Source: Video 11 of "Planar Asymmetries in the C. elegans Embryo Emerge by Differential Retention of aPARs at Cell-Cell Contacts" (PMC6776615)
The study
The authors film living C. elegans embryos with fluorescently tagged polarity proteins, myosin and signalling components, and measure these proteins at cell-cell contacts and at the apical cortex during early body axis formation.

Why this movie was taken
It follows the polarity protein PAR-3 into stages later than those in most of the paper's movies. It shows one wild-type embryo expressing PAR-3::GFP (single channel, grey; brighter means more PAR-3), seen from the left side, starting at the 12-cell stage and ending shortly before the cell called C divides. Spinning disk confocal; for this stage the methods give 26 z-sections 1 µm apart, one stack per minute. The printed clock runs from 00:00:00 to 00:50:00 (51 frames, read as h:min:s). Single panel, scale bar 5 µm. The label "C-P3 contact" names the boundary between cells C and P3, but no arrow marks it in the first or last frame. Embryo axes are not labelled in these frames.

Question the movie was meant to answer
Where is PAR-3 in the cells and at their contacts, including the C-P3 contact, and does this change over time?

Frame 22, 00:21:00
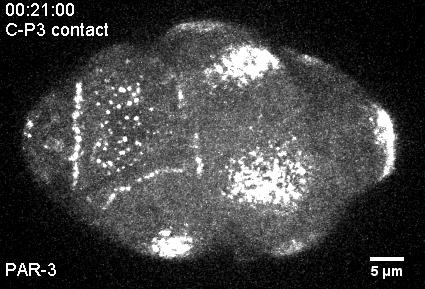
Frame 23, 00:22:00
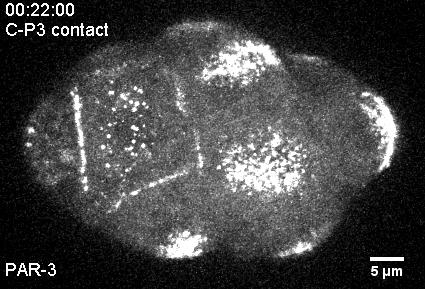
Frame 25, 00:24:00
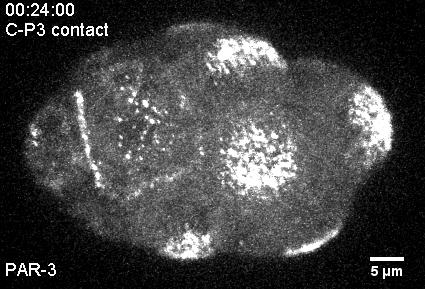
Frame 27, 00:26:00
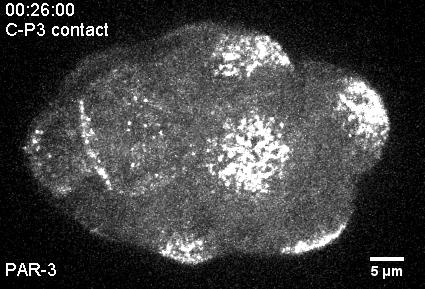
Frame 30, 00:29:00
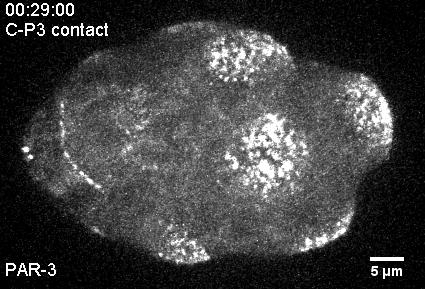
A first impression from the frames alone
The C-P3 row survives while C's other PAR-3 pools disappear. Seen: a dense row forms by frames 16-17. C's ventral and central borders fade at frames 24-26 and its apical clusters at frames 26-29, yet the row remains, thinner, bowed and beaded. It breaks into separated beads at frames 35-42, when the AB cells have gone diffuse or are rebuilding. Inference: P3 may own a large part of the row, and its late break-up could reflect P3's own mitosis, which in the standard lineage follows the 8-to-16 AB division. Protection by the contact itself remains possible.

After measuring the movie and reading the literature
PAR-3 row outlasts one neighbour cell's division
In the one worm embryo filmed this way, a line of polarity protein PAR-3 between cell C and the germline cell P3 stays in place while C loses most of its other PAR-3, apparently during its division, so part of the line may belong to P3, although this was not tested.

What could not be tested comes first: no movie has a membrane or nuclear marker, so which cell owns the row, and when P3 divides, remain unknown. Only one embryo shows this contact for long enough.

The first reader's observation holds in that embryo. A dense PAR-3 line stands between C and P3 from about frame 16. From frame 24 C loses its other PAR-3. The ABarp border is gone by frame 27, the ABplp border is nearly gone at 28-29, and the apical clusters are at 6-19% of their earlier level in frames 28-31. The C-P3 line keeps a contrast of 0.76-1.05 in frames 28-32, against at most 0.30 for random lines, and small shifts of the hand-drawn line do not change this. The line does weaken and bead from frame 30, and saturation hides part of its fall.

The timing matches C's own division, inferred from its rounding and the two cluster groups that follow. The AB cap stays bright until after frame 32. This conflicts with the S11 caption, which ends the movie before C divides.

PAR-3 clusters are dispersed by PLK-1 at mitosis in the zygote. Of five rows that could be followed through the apparent division of one partner, three were lost: ABarp-C, ABplp-C and, in Video S10, MS-E. C-P3 was kept. A fragment of the ABpl-C row also remained when AB was diffuse at frames 12-13 (by eye), so C-P3 is the clearest case but not alone. A contact does not by itself save a row.

The simplest reading is that P3 owns part of the line. P3 has PAR-3 foci at its tip when C has little, and P blastomeres up to P3 load PAR-6 early in their cycle. I put this at about 50%. Against it, E and AB cells also had clusters while their rows were lost, and the lower end of the line, about 3 µm past P3's visible edge, persists as well as the rest. Protection of C's own PAR-3 is not excluded (30%).

The late break-up is seen (coverage 0.71-0.76 in frames 34-37, 0.24 at frame 40) but uneven afterwards, and mixed with P3 leaving view and with clusters of C's daughter. A link to P3's mitosis is untested.

The source paper names the row, and Fig 7D, apparently the same embryo, marks it at 21'. In the parts read it does not discuss C's division or ownership. What is left as new is modest: one row, in one embryo, outlasting one partner's PAR-3 loss. Cell-specific depletion with histone and membrane markers would decide.

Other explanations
1. C's PAR-3 at this contact is protected or disassembles slowly (30%). For: the lower end beyond P3's visible edge persists; the row weakens without clearing. Against: C's two AB borders clear, and MS-E clears. Not excluded.
2. Both cells contribute and C's daughter refills the row at once (10%). For: new clusters from frame 30. Against: the row is continuous at frames 28-29, when C's clusters are lowest.
3. Projection of a deeper contact onto the line (10%). For: 26 slices taken and a projected view; L-shaped lower end in frames 30-32. Against: smooth continuity from frame 16.
4. For the late break-up only: P3 mitosis, P3 leaving the imaged slices, or mixing with clusters of C's daughter. Cannot be separated.

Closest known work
PMC6776615 (opened, source): nearest. Same row, pictured at 21'. Left as new: its survival while C's other pools go, and the question of which cell owns it.
PMC13170641 (opened in part): P1-P3 accumulate PAR-6 around the membrane early in the cycle and clear it from PAR-2 domains at mitosis. Same: cell-cycle-timed aPAR in P3. Differs: PAR-6, no C-P3 contact in the passages read.
PMC7859328 (opened in part; reviews Dickinson et al. 2017): PLK-1 disperses PAR-3 clusters in mitosis. Differs: one-cell embryo.
PMC5563072 (abstract only): PAR-3-dependent aPKC assemblies in the zygote.
PMC10949086, PMC4501849 and PMC9641140 (opened in part): no usable C and P3 division times found.
Arata et al. on contact control of P2/P3 PAR polarity: a lead from memory, not returned by search.

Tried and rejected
Noise, bleaching and line placement as causes. AB division as the cause of C's border loss: the AB cap stays bright 6-9 min longer. Seeing P3 mitosis: no nuclear signal, and smoothed views do not show it. Tip signal as a P3 cycle clock: C-daughter clusters enter the box near frame 39. Using the lower end of the row to rule P3 in or out: upper and lower parts behave alike. Published C and P3 division times: none found, so lineage order rests on established knowledge.

